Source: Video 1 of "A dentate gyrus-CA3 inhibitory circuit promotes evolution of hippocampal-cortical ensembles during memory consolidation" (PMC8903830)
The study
The authors inject lentivirus into the dentate gyrus of adult male C57Bl6/J mice, either an shRNA against Ablim3, meant to raise feed-forward inhibition onto CA3, or a non-target control (shNT). They then image neurons in hippocampal CA1 or the anterior cingulate cortex (ACC) with a head-mounted miniature microscope before, during and after contextual fear conditioning.

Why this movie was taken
It is an example recording from the ACC of a control (shNT) mouse, acquired during a 6-min baseline session in a familiar cage with bedding; no foot-shock is given. ACC neurons express the calcium sensor GCaMP6f from the CaMKII promoter (brighter when calcium rises), viewed through an implanted GRIN lens 0.5 mm across. Single greyscale panel, normalized as dF/F. Recorded at 20 frames/s, then downsampled 4x in space and 2x in time; the file contains many repeated frames, so real time per frame is uncertain. No clock or scale bar is visible in the frames supplied.

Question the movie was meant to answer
What does calcium activity in ACC neurons of a control mouse look like at baseline: where does the signal change, when, and how?

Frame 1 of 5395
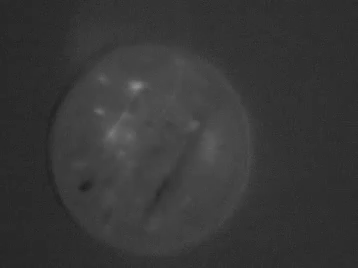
Excitatory neurons of the anterior cingulate cortex, a prefrontal area that helps store and retrieve remote contextual fear memories, are being watched in an awake control mouse exploring a familiar cage. The CaMKII promoter directs GCaMP6f mainly to pyramidal cells. When such a cell fires, voltage-gated channels admit calcium, GCaMP6f binds it and brightens within tens to hundreds of milliseconds, then dims over several hundred as calcium is pumped out; bursts summate into larger, longer signals. The virus went into the dentate gyrus, so any effect on these cells would arrive indirectly through hippocampal-cortical circuits. With the non-target shRNA and no shock, this session samples ordinary ongoing activity.

At this moment activity looks sparse: a few compact, soma-like spots stand out, the strongest toward one edge of the lens field, above a diffuse glow that probably includes out-of-focus neuropil and deeper cells. A thin streak leading into a bright patch may be a dendrite joining its soma. Because dF/F compares each point with its own reference, steadily bright cells should largely cancel, so the spots are probably cells above their usual calcium level; one frame cannot exclude movement, and only rises and decays can confirm firing. A fixed absorber should cancel too, so the dark oblique band, probably a blood vessel, must not be sharing the glow around it. A small dark spot near the lens margin may likewise be a cell below its reference.

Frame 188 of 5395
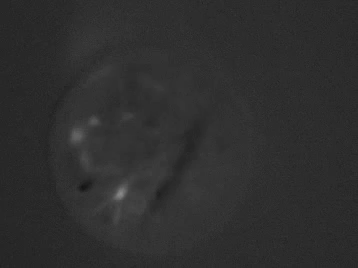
Activity passes from one small set of ACC neurons to another rather than persisting in a fixed group. The cells prominent at the start have dimmed, including the brightest, which stayed lit for a while before fading. Cells beside the vessel then brightened and subsided, followed by elongated sources crowded round the dark spot at the field's margin. Now a different soma is brightest, with several others weakly lit. The vessel and dark spot hold their places, so tissue shift alone cannot explain this turnover; most of these signals are probably spike-driven calcium transients, which supports reading the earlier bright spots as active cells. The dark spot itself almost vanished early on and then deepened again, so it is probably a source below its own reference. It stayed dark while a bright streak lit along its edge, so the streak is more likely another cell than this one.

Thin processes fan out from the newly bright soma, consistent with dendrites in which back-propagating spikes may open calcium channels. Between somatic events, a faint mesh appeared, probably neuropil. The diffuse level is now lower across the field. That could mean less neuropil activity, but this study's other recordings also start bright and decline, so bleaching or normalization is likelier. Cells lit together need not be connected.

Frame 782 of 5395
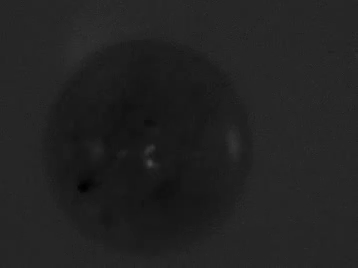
ACC neurons keep taking turns, and the number active together rises and falls. The soma with fanned processes flared three more times before going quiet. A scattered group of about eight lit together, including one dominant soma trailing a thin, probably dendritic process and an elongated cell beside the dark spot. The soma below the dark spot fired three separate bursts, and cells beside the vessel returned repeatedly, so the same neurons are being reused. After a weaker spell, about eight compact somata brightened together again; they have now faded, leaving two small adjacent sources, either neighbouring cells or parts of one, and a broad patch at the margin beyond the vessel. This turnover fits brief bursts, perhaps driven by changing inputs as the mouse explores, though its behaviour is not shown.

The dark spot filled in weakly twice and then darkened again over tens of frames, as a small calcium rise would.

The diffuse signal varies separately: it rose early, especially beyond the vessel, and has now fallen across the whole lens field, taking most of the vessel's contrast with it. Reduced neuropil calcium could contribute, but so broad a drop may equally reflect bleaching, blood absorption, focus or normalization, so it does not establish network silence.

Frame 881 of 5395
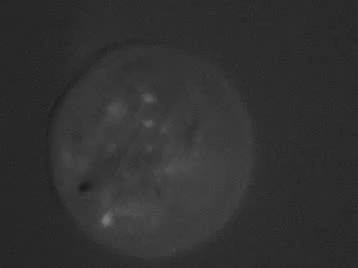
ACC neurons still fire in brief turns, and individual cells keep returning. The soma below the dark spot lights, fades to near background and lights again, as expected if calcium is cleared between separate bursts. In between, other cells take over, including an elongated one near the dark spot and then a bright soma with a thin, probably dendritic process, already dim now. The two adjacent central sources behave independently: one brightened as its neighbour faded, and now at most the neighbour is faintly lit. They are therefore more likely separate cells than parts of one.

A small spot that was darker than its surroundings now shines as a compact soma. In dF/F, that suggests a cell resting below its own reference level before firing.

The diffuse signal has risen across the lens field, strongest beyond the vessel. Synchronous neuropil input could contribute, but shading along the lens rim suggests movement or focus change too, so this is not clear evidence of network-wide firing.

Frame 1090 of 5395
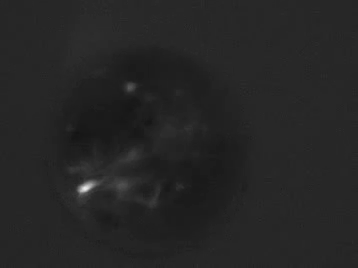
The dark spot near the lens margin now appears to be a neuron: the strongest calcium signal in the field comes from exactly that place. It stayed dark through several turns of other cells, lit weakly, dimmed, then brightened strongly. In dF/F, a cell whose reference level includes frequent or large transients falls below that level when quiet, so darkness here probably meant silence. The bright streaks seen earlier along its edge lay slightly to one side of this source, so they were probably a different, overlapping cell.

Its weak rise came with its neighbours: the soma below and several other sources along that margin lit together, one of the widest overlaps so far, perhaps through shared input. The soma below then faded, and its site is now darker than its surroundings, so the two do not always fire together.

Meanwhile other somata took brief turns, one with a thin, probably dendritic process. Faint strands now extend from near the bright cell into the tissue, consistent with dendrites filling with calcium during a strong burst, though overlapping cells could contribute. The diffuse signal has dropped again; focus or normalization remains possible.

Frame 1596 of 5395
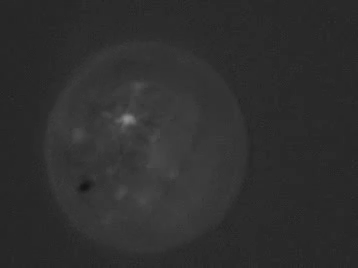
The strongly active neuron at the lens margin completes a run of three overlapping bursts and goes quiet. Its calcium signal decayed, rose again to a higher peak, then rose a third time before fading over tens of frames, so repeated spiking kept calcium high for about 170 frames. It then sank below its dF/F reference, where it has stayed apart from one weak, brief rise. This bright-to-dark reversal in one place supports reading the dark spot as a silent neuron. The strands beside it faded and reappeared with the second burst, strengthening the case that at least some are its dendrites.

The soma below fired once during this run and again several times while the neuron was dark, and a compact cell tucked just beneath the neuron lit separately, so these neighbours can fire independently. Other cells took turns, including one soma with a thin process. Most recently, one compact soma gave way to a nearby star-shaped one, whose short radiating processes are probably calcium-filled proximal dendrites.

The diffuse signal rose, fell and has risen again, now reaching the lens rim almost uniformly. Synchronous neuropil activity may contribute, but opposed bright and dark rims early in the interval point to tissue or lens movement.

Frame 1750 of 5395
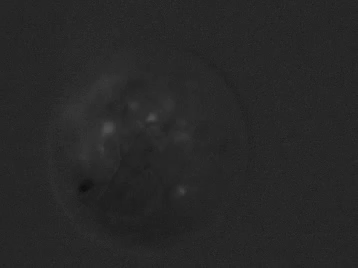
The neuron at the lens margin breaks its silence with a much shorter calcium event than its earlier burst. Its dark site, just slightly offset, turned bright and elongated, then fell below its dF/F reference again and remains dark now. The soma below it also went from dark to bright at about the same time, dimmed, and brightened again while its neighbour was silent. The two cells can therefore be active together or apart; shared input could explain the overlap, but one coincidence does not show a connection.

The star-shaped cell had faded by then, and a scattered group of somata near the lens margin had taken its place. Branching strands near the dark neuron appeared before it lit, so they probably include other cells' dendrites or neuropil. Now three or four separate somata are lit, showing that turnover continues. The diffuse signal rose briefly with those strands, then fell; its patchy shading now leaves focus or movement possible.

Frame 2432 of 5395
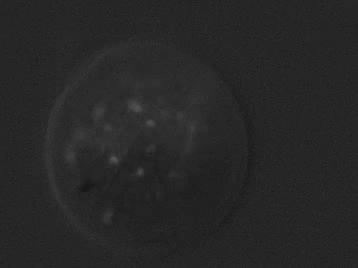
ACC activity now spreads across more cells: roughly eight to ten compact somata are weakly to moderately lit at once, where earlier moments usually showed a few. This probably reflects a chance overlap of brief bursts or a shared input, and no single cell dominates.

Before this, the lens-margin neuron fired its strongest burst so far. An elongated neighbour on its outer side lit first; the neuron then reversed from dark to bright, sagged, and climbed to about twice that first peak, with strands fanning inward that are probably its dendrites filling with calcium. The signal took about 100 frames to decay and then sank below reference. The soma below fired before and during this burst. While the neuron was silent, a soma with fine, probably dendritic processes took over, followed by a tight central cluster; a compact cell tucked just beneath the neuron then lit, and the soma below flared strongly. The neuron lit again more weakly and is now dark. These neighbours therefore overlap at times without being obliged to fire together. The soma below also fell darker than its surroundings between bursts, so dark-when-silent is not unique to one cell.

The diffuse signal surged across the whole lens field, then fell. Opposed bright and dark rims now indicate movement, so the shallower dark site need not mean renewed firing.

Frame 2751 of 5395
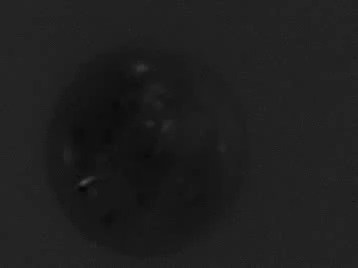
The widespread overlap of active ACC cells breaks up, and activity returns to small, changing groups. A soma beyond the vessel lights four times, with gaps near background, consistent with repeated bursts and calcium clearance between them; some central somata do so twice. A long, straight process appears briefly and is gone now; with opposed rims shortly before, it may be a dendrite or a tissue edge.

The lens-margin neuron fires a series of modest bursts, falls well below its dF/F reference while neighbours light around it, and fires once more before fading. A thin bright streak then flares along its edge and is now the brightest source, with the neuron's own site dark beneath it. One displaced cell could make such a pair, but the streak lies just where it lay in earlier turns, there is little opposed shading, and the dark site has not moved. A second neuron overlapping the first in this view is therefore likelier, firing while the margin neuron is silent. The soma below fired early, then stopped, and its site is dark.

The diffuse signal rose beyond the vessel, then fell across the field; network silence need not follow.

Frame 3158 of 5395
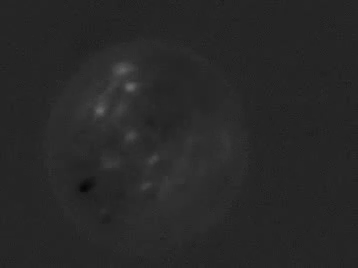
The lens-margin neuron fires two strong bursts as ACC activity shifts from a few cells to a wider group. The streak beside it fades, leaving its site dark; the neuron then brightens sharply in its usual place. Opposed rims are strong, but the source fills the formerly dark site exactly and decays while the rims persist, so a calcium rise is likelier than displacement. As it dims, a compact cell tucked just beneath it lights, joined by another on its far side, with the neuron's own site dark between them. It then fires again, more strongly, with little opposed shading and a fading fan of inward strands, and the signal declines over about 100 frames. The soma farther below stays dark throughout, so it shares neither burst. One or two central somata take turns meanwhile.

The margin neuron is now darker than its surroundings, without rim shading, which favours silence. About seven other somata are lit, the brightest clustered on the side opposite the dark neuron, with a faint strand between two of them that could be a dendrite or neuropil. The diffuse signal has risen too, so a focus change may add to the rise, but not explain which cells stand out.

Thin dark lines appeared mainly with strong opposed rims, so they are probably small vessels or tissue edges shifted by movement.

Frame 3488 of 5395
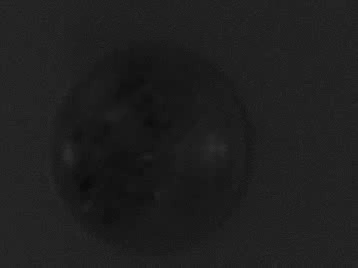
Activity in the ACC contracts from the wider group to a very quiet moment, but in steps, not as one smooth decay. Two somata on the far side stayed lit while the lens-margin neuron brightened, partly along the overlapping streak at its edge, so more than one cell may have contributed. Most cells then faded and the neuron turned dark, only to brighten again briefly in its own place. Next, a different soma flared strongly with a short process, probably a proximal dendrite, beside a weaker neighbour; it was the brightest event of this stretch. Such quick replacement fits brief bursts followed by calcium clearance.

The soma below the lens-margin neuron, silent for a long while, fired twice while that neuron was dark or fading, again showing independence. A compact source then brightened between the two while the soma below held its place; this is probably the cell seen before just beneath the margin neuron, not that neuron displaced.

Now those somata are dim or dark, leaving two broad, faint patches at opposite margins, probably out-of-focus cells or neuropil. The diffuse signal rose during the interval and has fallen below the level outside the lens, so focus or normalization may exaggerate the quiet.

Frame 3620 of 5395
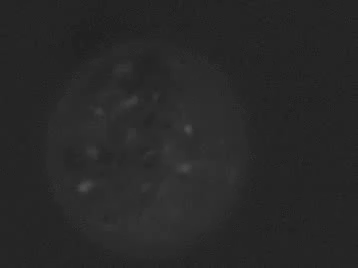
ACC activity rebuilds from near-quiet to a wider group. First it sank further: one central soma glowed weakly and faded as the diffuse signal reached its low. A single soma then flared, with fine strands running from it toward the lens margin, probably dendrites filling with calcium during a burst. It dimmed as scattered weak sources replaced it.

The lens-margin neuron then reversed from dark to the strongest signal, with strands fanning inward from it at the start, probably its own dendrites, and has begun to dim while still lit. The bright soma occupies the same place as the dark spot and stays lit now without opposed rims, so a renewed calcium burst is likelier than displacement. The soma below it stayed dark, so this burst was not shared by both. The central soma also returned, then faded again, as if calcium had been cleared between bursts.

About ten somata are now lit, most of them weakly, perhaps through shared input. The diffuse signal has climbed above the level outside the lens, so focus or normalization may inflate the count, but cannot explain the turnover.

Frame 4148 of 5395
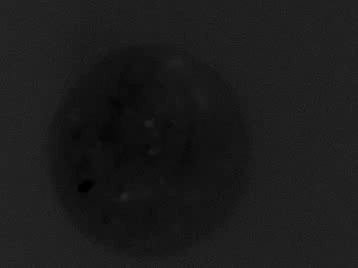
ACC activity narrows from about ten lit somata to a few weak ones, but not steadily: a broad group of about ten lights again midway before thinning out. The lens-margin neuron loses its calcium signal early and its site turns dark. A thin streak then flares twice along its edge, first under strong opposed rims, then brighter with little shading. Both times it sits in the same place above an unmoved dark spot, so displacement does not explain it; a second, overlapping neuron was firing while the margin neuron stayed mostly silent. As the streak fades, another elongated neighbour lights on the outer side, and a further one later on the inner side, so several cells crowd this spot. The soma below fires a few short, modest bursts.

Elsewhere, one soma flares with a long, tapering process, probably a dendrite carrying calcium during a burst, then disappears within the next turn. A faint mesh appears at times, consistent with neuropil activity.

Now only three or so compact somata glow weakly, and the margin neuron's site is very dark. The diffuse signal, high earlier, has dropped below the level outside the lens; focus or normalization may deepen that darkness, so it does not measure how silent the cell or network is.

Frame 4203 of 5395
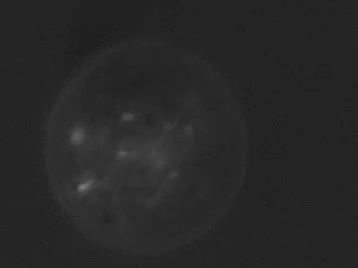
The lens-margin neuron ends its silence, and ACC activity rebuilds from a few weak cells to about seven lit somata or patches. First, the elongated neighbour brightens while the margin neuron's own site stays dark and in place. The neighbour then dims as the dark patch narrows, perhaps as calcium begins to rise in the margin neuron, although opposed rims leave movement possible. Now the formerly dark site holds the brightest signal without those rims, so a fresh calcium burst is likelier than displacement. The soma below it remains dark, so it does not share the burst.

A second soma farther along the same margin, also dark before, lights weakly, fades and returns strongly. Its broad, soft outline suggests a cell somewhat out of focus. Between these events, a central soma flares with a tapering process, probably a dendrite, and is already nearly gone, as expected for a brief burst.

The diffuse signal has risen above the level outside the lens; neuropil activity, focus or normalization could contribute, but none alone explains this cell-by-cell order.

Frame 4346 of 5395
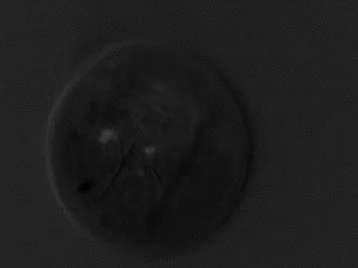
ACC activity moves through several small groups and ends with two main lit somata. The lens-margin neuron and the second soma along its margin were still lit as five or six other cells brightened across the field, so their bursts overlapped. Nearly all then faded together. The margin neuron turned dark and was very dark later without opposed rims, which favours silence after its burst and calcium clearance. The second soma's site is now dark too, though movement could contribute.

From that lull, a compact central soma lit and stayed weakly lit while another flared; the thin line beside the flare is partly dark, so it may be a dendrite or a tissue edge. Another set replaced them, including one cell near the opposite margin.

Now strong opposed rims return with thin dark lines, supporting the view that these lines are vessels or edges exposed by movement. The diffuse signal has fallen well below the level outside the lens, so movement or focus may exaggerate the quiet.

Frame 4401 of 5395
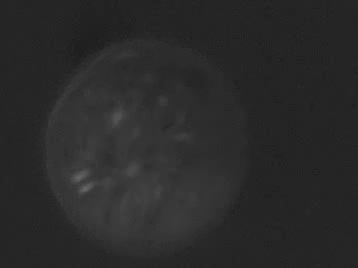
The lens-margin neuron fires again, this time together with its elongated outer neighbour. The neighbour begins to brighten while the margin neuron's site is still dark; both are then strongly lit side by side, stay so for a while and are now dimming. Because the lower source occupies exactly the formerly dark site and the opposed rims have faded, overlapping calcium bursts in two cells are likelier than one displaced cell. Shared input could explain the overlap. A fan of faint strands reaching inward appears at the brightest point and soon thins, consistent with dendrites or neuropil filling with calcium. The compact cell tucked just beneath was weakly lit beforehand and faded as they fired, while the soma farther below stayed dark.

Earlier, other somata took brief turns, two with thin bright processes, probably dendrites, although one lies along a dark line and may be an edge. Now five or so central sources glow weakly. The diffuse signal has climbed above the level outside the lens, strongest beyond the vessel, so focus or normalization may add to that count.

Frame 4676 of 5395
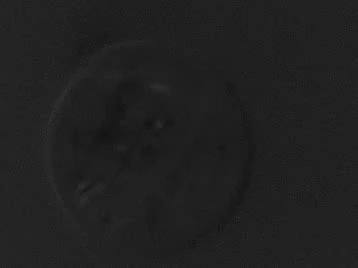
ACC activity passes through several groups, then sinks to near-quiet. The paired burst ends first: the lens-margin neuron and its neighbour lose their calcium signal while about eight compact central somata light. The neighbour then brightens alone, with the margin neuron's site dark beside it, so their earlier overlap was not obligatory. The margin neuron next goes from dark to lit in the same place and stays lit, though weaker, even as the diffuse signal falls below the level outside the lens. A local calcium burst therefore explains this better than a general brightness change.

As it lit, a soma near another margin flared with a long tapering process, probably a dendrite, and was gone soon after. One soma on the far side of the vessel field lit early, faded and returned, consistent with separate bursts.

Now only faint spots remain. A thin dark line flanked by weak patches crosses the margin neuron's site under opposed rims, so movement may be exaggerating its silence.

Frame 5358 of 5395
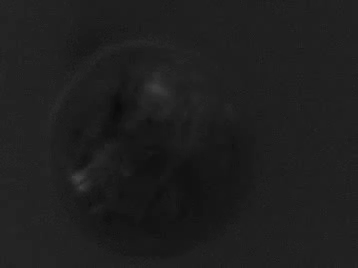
The lens-margin neuron fires two long, strong bursts, with a long silence between them. Its outer neighbour leads: it lights first, tapering into a probable dendrite, while the neuron's own site is still dark. The neuron then becomes the strongest source, dims partway and flares again, staying lit for about 130 frames before falling below its dF/F reference, where it stays but for one weak flicker. The second burst starts modestly and then climbs to a peak higher than either of the first, with strands spreading inward, before slowly fading. The soma below lights with the first burst, lights again while its neighbour is silent, and barely rises during the second. The pair therefore overlap or alternate, which argues against obligatory coupling.

Several other somata share the first burst, then nearly all fade. During the margin neuron's silence, central somata flare along thin processes, probably dendrites filling with calcium, and disappear soon after.

Now two weak patches mark the margin neuron's fading burst and its outer neighbour, brightening slightly. A broad glow beyond the vessel, with the diffuse signal low elsewhere, suggests neuropil activity or uneven focus. Overall, this control ACC shows sparse, changing activity drawn from neurons that fire again and again.

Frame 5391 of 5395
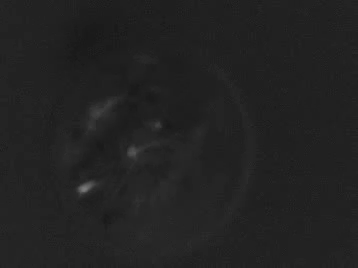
The lens-margin neuron fires once more, so its fading signal in the last note was a lull between calcium rises. Its two weak patches sank to a thin streak while the field was darkest; now its site is the brightest source, compact and tapering inward, probably into a dendrite. The bright rim has switched sides, so movement could explain its small shift in position, but hardly the large gain in brightness without a dark partner. The soma below stays dark, so it does not share this burst.

Before this, the broad glow beyond the vessel faded and one compact central soma lit while the diffuse signal was low, which favours a local calcium rise. That soma is already dimming as another flares with a long curved process, probably a calcium-filled dendrite. A broad, elongated patch near the margin has also appeared, perhaps an out-of-focus cell or neuropil.

The diffuse signal has risen to roughly the level outside the lens, so focus or normalization may add brightness everywhere, but cannot make one soma dim while others brighten.

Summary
Excitatory ACC neurons fire; calcium enters, GCaMP6f brightens, then dims as calcium is cleared. Here this produces sparse, shifting activity: usually two or three of about 36 recognisable sources are strongly lit, then others replace them. Groups widen to about eight to ten, many of them faint (298, 667, 2432), and shrink to near-quiet (3488, 4676). The pool is stable: nearly every source fires in each sixth of the recording. Some flaring somata show thin, tapering processes, probably calcium-filled dendrites.

One neuron near the lens margin fires most strongly. Its site is dark at 1, lit at 1090, dark at 1596, at its brightest near 1900, lit near 2836 and 2980, dark at 3158, lit by 3620, dark at 4148, lit at 4203, dark at 4346, lit with an outer neighbour at 4401, lit near 4720-4790 and 5300, and again at 5391. The soma below fires many short bursts, then is silent from about 2500 to 3350.

The diffuse signal falls over roughly the first 800 frames, probably through bleaching or normalization, as in the knockdown ACC and control CA1 recordings; later it rises and falls. In recordings of this kind neuropil, out-of-focus cells, blood, bleaching and focus drift all contribute to such background (PMC5871355). Clear transients are somewhat fewer in the second half, but loss of signal could explain part of that.

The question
Largely answered in kind. In this control mouse, baseline calcium activity consists of brief, local signals in scattered somata, whose active set changes moment to moment while the pool stays the same. Frames 1, 1596, 3158 and 5391 show different lit sets; the margin neuron's dark-to-bright reversals (1090, 1596, 1900, 5391) are the clearest local change. The wide and quiet moments do not show network events: transient onsets coincide no more often than expected if each cell fires independently.

Exact timing is uncertain. If the file spans the whole 6-min session, it runs at about 15 frames per second; most transients then halve in about 1-2 s, and the margin neuron's longest bursts last about 10 s. Opposed bright and dark rims, as at 4346, mark movement. The mouse's behaviour is not shown, and one control recording cannot reveal effects of Ablim3 knockdown or of fear learning.

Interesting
1. The margin neuron's site lies below its surroundings for about half the movie and far above them for about a fifth. Its dF/F reference probably includes its many large transients, making it an unusually active cell. I am fairly sure, because the reversal recurs in one fixed place; raw fluorescence and a low-percentile baseline would confirm it.

2. Several cells crowd that place: a thin streak that flares along the neuron's edge while its own site stays dark (82, 325, 2728, 3853), an outer elongated neighbour (4465, 4690), a compact cell just beneath (2314, 2926) and the soma farther below. The streak keeps its position whichever way the rim shading runs, so I think it is a separate cell, not the neuron displaced. The margin neuron overlaps with the outer neighbour and with the soma below no more than expected by chance, so shared input remains a guess. Source separation would test identity; slice recordings would test connections.

3. The dark oblique band is dark early, loses its contrast by about frame 800 and is slightly brighter than its surroundings for much of the rest. A fixed absorber should cancel in dF/F, so a vessel changing in calibre or position, or bleaching more slowly than the labelled tissue beside it, is likelier. I have low confidence which; a calcium-insensitive fluorophore and a blood tracer would separate them.

